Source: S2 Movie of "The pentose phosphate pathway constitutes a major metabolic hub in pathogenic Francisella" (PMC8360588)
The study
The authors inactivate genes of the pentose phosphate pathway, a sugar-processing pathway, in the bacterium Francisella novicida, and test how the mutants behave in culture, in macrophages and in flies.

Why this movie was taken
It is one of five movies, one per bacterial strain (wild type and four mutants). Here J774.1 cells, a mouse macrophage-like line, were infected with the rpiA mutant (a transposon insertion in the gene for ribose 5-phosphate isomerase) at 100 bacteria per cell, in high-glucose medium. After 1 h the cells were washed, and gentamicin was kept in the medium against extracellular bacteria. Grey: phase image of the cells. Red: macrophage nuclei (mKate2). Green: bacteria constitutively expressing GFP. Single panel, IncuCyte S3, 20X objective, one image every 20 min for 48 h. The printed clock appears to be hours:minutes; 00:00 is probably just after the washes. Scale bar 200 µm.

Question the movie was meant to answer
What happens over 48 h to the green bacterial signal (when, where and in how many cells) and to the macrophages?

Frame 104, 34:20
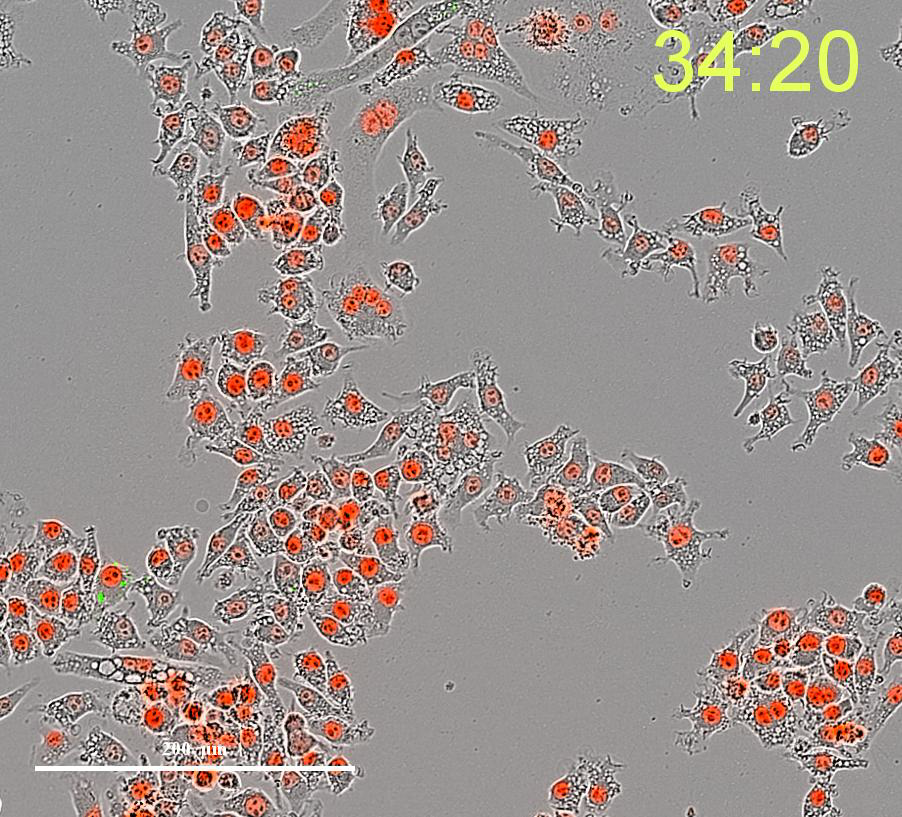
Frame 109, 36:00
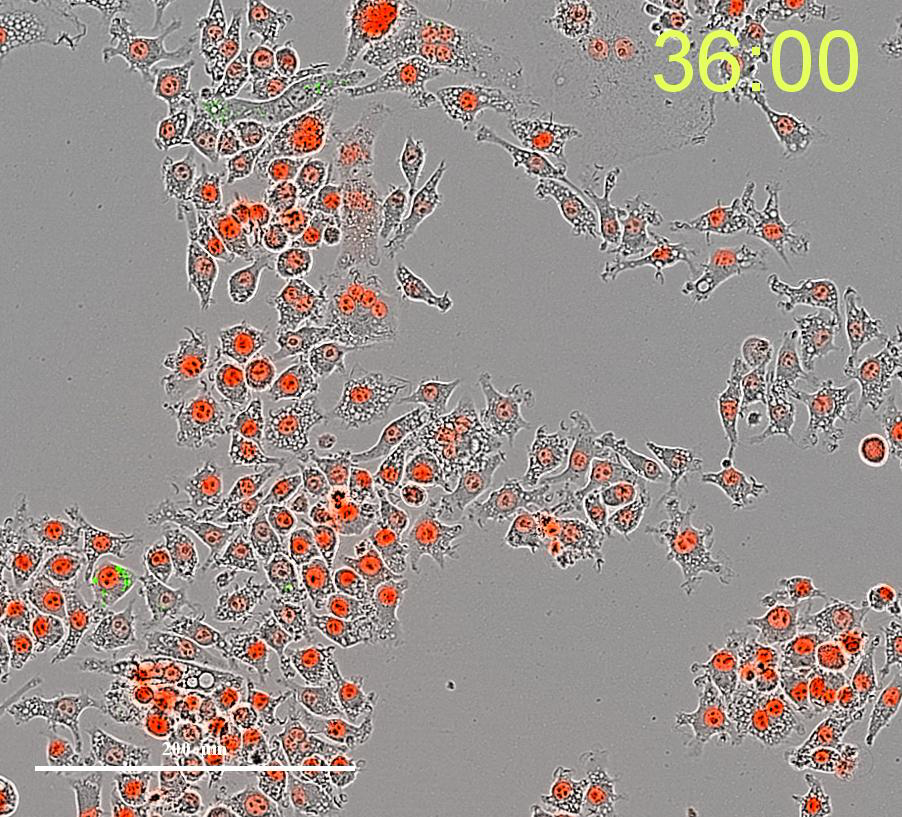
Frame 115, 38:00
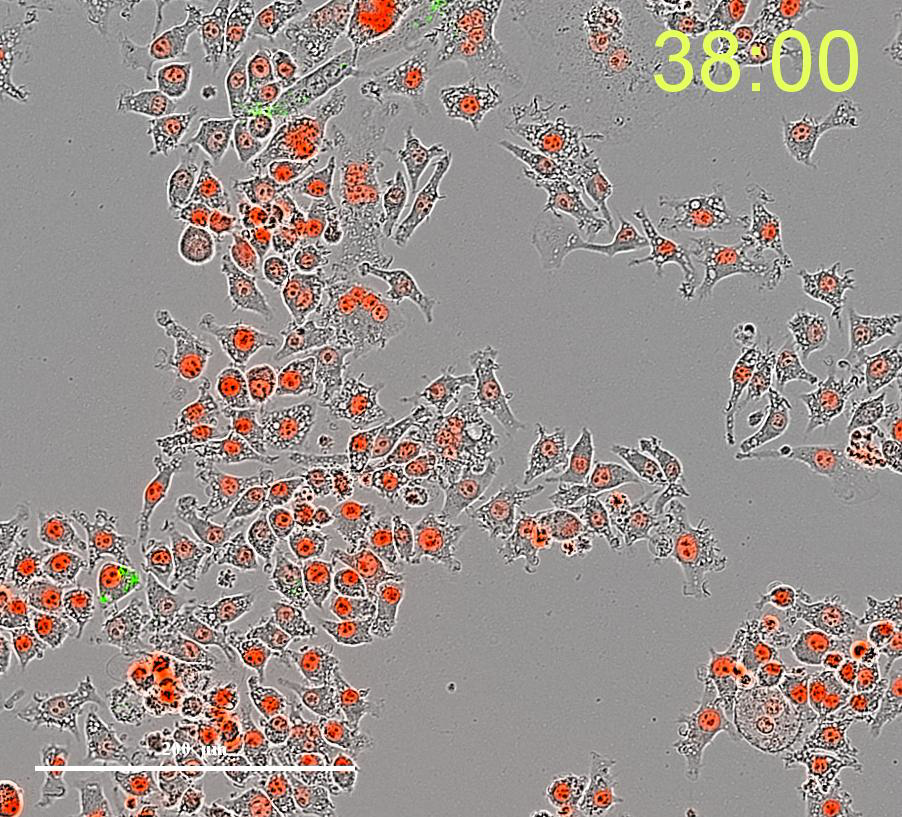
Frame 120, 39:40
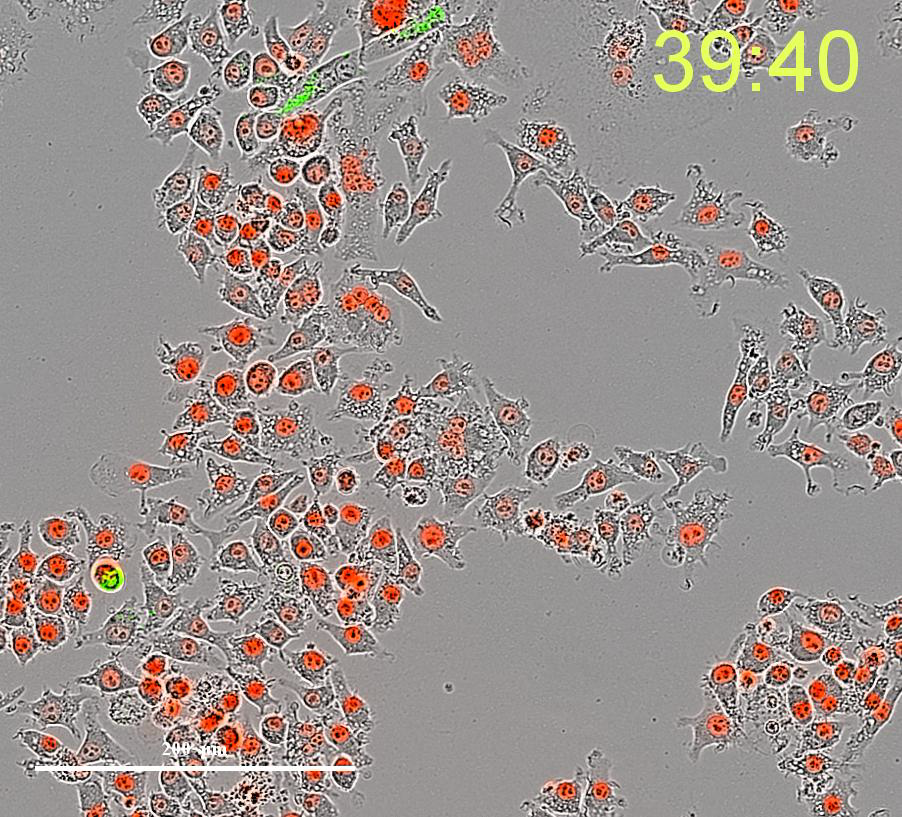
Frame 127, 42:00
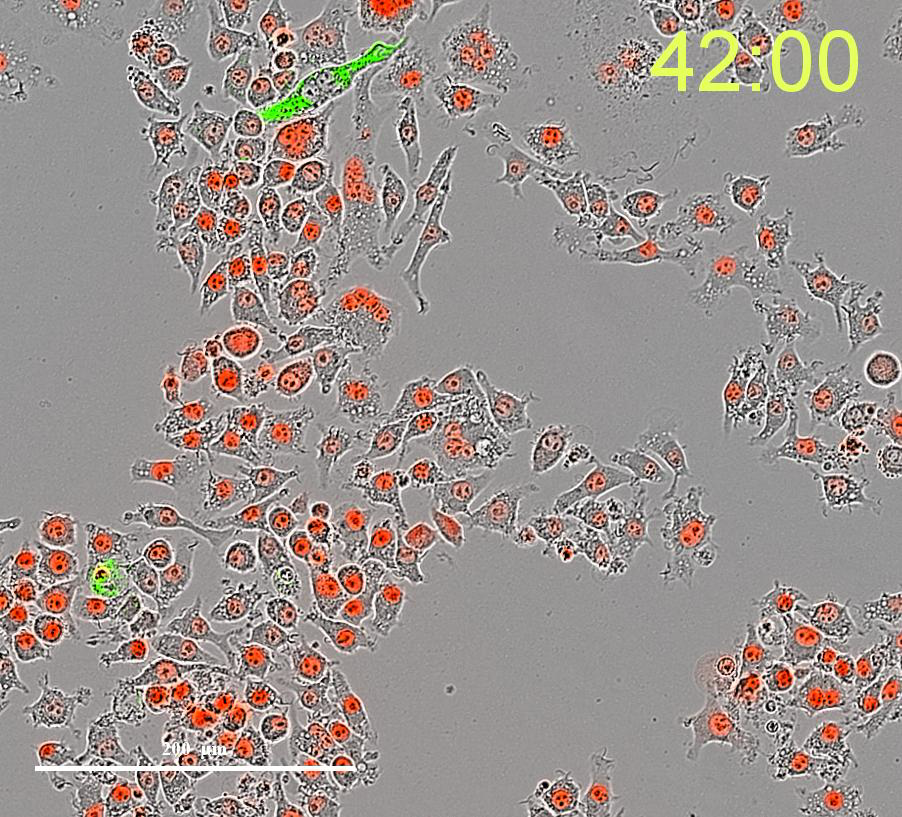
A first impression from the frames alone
Two separated bacterial groups brighten in parallel at opposite ends of the same host. From about 36:00 to 41:00 GFP thickens at both ends of the elongated cell, with the nuclear middle nearly clear, and the two groups join by 42:00. If this is one cell, a near-simultaneous start at two sites favours a change in host state, or a property of all its bacteria, over a single late revertant expanding from one spot. Movement of bacteria through the cytoplasm could weaken that argument, and the two ends could belong to two overlapping cells.

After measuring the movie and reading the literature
Stalled bacteria resume growth inside one macrophage
In one macrophage of this movie, faint groups of a metabolically impaired bacterium stayed at a constant level for about 20 hours, then bacteria on both sides of the nucleus grew at similar rates until they filled the cell; whether they came from one bacterium or several is untested.

The key tests cannot be run on this video: a two-colour infection to count founders, and a membrane label to prove one host. What follows concerns 1 host, of 2 that became bright in this field.

The rpiA mutant lacks a step of the pentose phosphate pathway. The first reader saw bacterial groups brighten in parallel at both ends of a long macrophage and argued for a shared cause over one revertant.

The observation holds. The groups flank the nuclei of what is very probably one cell, which later shortens into a single body. Doubling times are 1.25 and 1.37 h, and their ratio stays at 1.01-1.23 from 39:20 to 42:00. Before that the ratio swings from 0.37 to 3.35, and the right end is outside or at the edge of the field when growth begins, so exact simultaneity is not shown.

The argument from parallel growth is weak. Foci travel along the cell within an hour, so one clone could reach both ends and then grow equally. Two-sidedness also occurs in normally growing talA bacteria.

The host's earlier history says more. It already carries faint foci by about 08:20-12:00. The signal is flat from 10 to 32 h (slope -0.059 to +0.017 doublings per hour), then rises sharply at 32.0 h; nine analysis settings give 31.8-32.0 h. Separated foci appear in 38 of 68 frames, against 11 of 360 random windows. But 30 of 68 frames lack them, and a mid-cluster window that shows them in 21 of 67 frames never became bright, so resident bacteria are not sufficient.

The host loses its vacuolated look and elongates at frames 96-98, as growth starts. The direction of cause is unknown, and the other bright host grew while compact.

I put several resident founders at 0.5 and a redistributed suppressor clone at 0.33. Host state as trigger is untested (0.25). One comparable late, two-ended host appears in 1 of 4 other movies, rpe; its stall was not traced. tktA shows no late growth.

The paper already reports late growth in a limited subset of cells (Fig 5) and a few spots per rpiA host earlier (Fig 4). Fig 3A shows viable counts rising between 10 and 24 h, so this flat host is not typical. S13 proposes a metabolic shift. What is left as new is one host followed from stall to growth; lag then growth in macrophages is known for E. coli LF82. A new case of a known kind.

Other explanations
1. One altered (suppressor) bacterium, its descendants redistributed by movement: 0.33. For: rare hosts, movement, unstable early ratio. Against: foci at both ends before onset; precise loss of the transposon insertion is unlikely (established knowledge), suppressors are not excluded. Untested: two-colour infection, recovery of bacteria.
2. New bacteria from a neighbour at about 32 h: 0.08. Transfer between macrophages is known; no bright donor is nearby and the host already had foci.
3. Hidden slow growth, or growth balanced by killing, below or near the display floor: 0.05 for a pure threshold effect; balance by killing is not excluded.
4. Two overlapping hosts: 0.04; continuous outline that contracts and rounds as one body.
Geometry: bacteria on both sides of a nucleus also occur in talA, so the two poles carry no mechanism.

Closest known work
Nearest: PMC8360588 (source, opened): late resumption of rpiA in few cells, and few faint spots per host earlier. Left as new: one host followed through a flat stall into growth, with rates on both sides.
PMC6855411 (opened, passages): E. coli LF82 in THP1 macrophages, lag, non-growing states, then replication; phagolysosomal, other species, not two groups in one followed host.
PMC4786427 (opened, passages): live transfer of Francisella between J774 cells; bears on a rival.
PMC10987565 (opened, passages): same lab, wild-type F. novicida IncuCyte movies, dissemination and macrophage reorganisation; no stalled mutant in the passages read.
PMC3374820 (abstract only): few epithelial cells account for most Salmonella replication.

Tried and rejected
Onset at 36:00 (rise begins at about 32 h). Right end starting at frame 104 (edge of the field). Left dip at frame 111 (window crop, reduced). Hinge onset of 18 h for the lower-left host (its cell enters the window only at about 22 h). Host elongation as a general requirement. Parallel rates as evidence against a single clone. Faint separated foci as specific to the host that grew (mid cluster 21 of 67 frames). The flat host as typical of the population (Fig 3A). Literature: five searches, no direct precedent found.

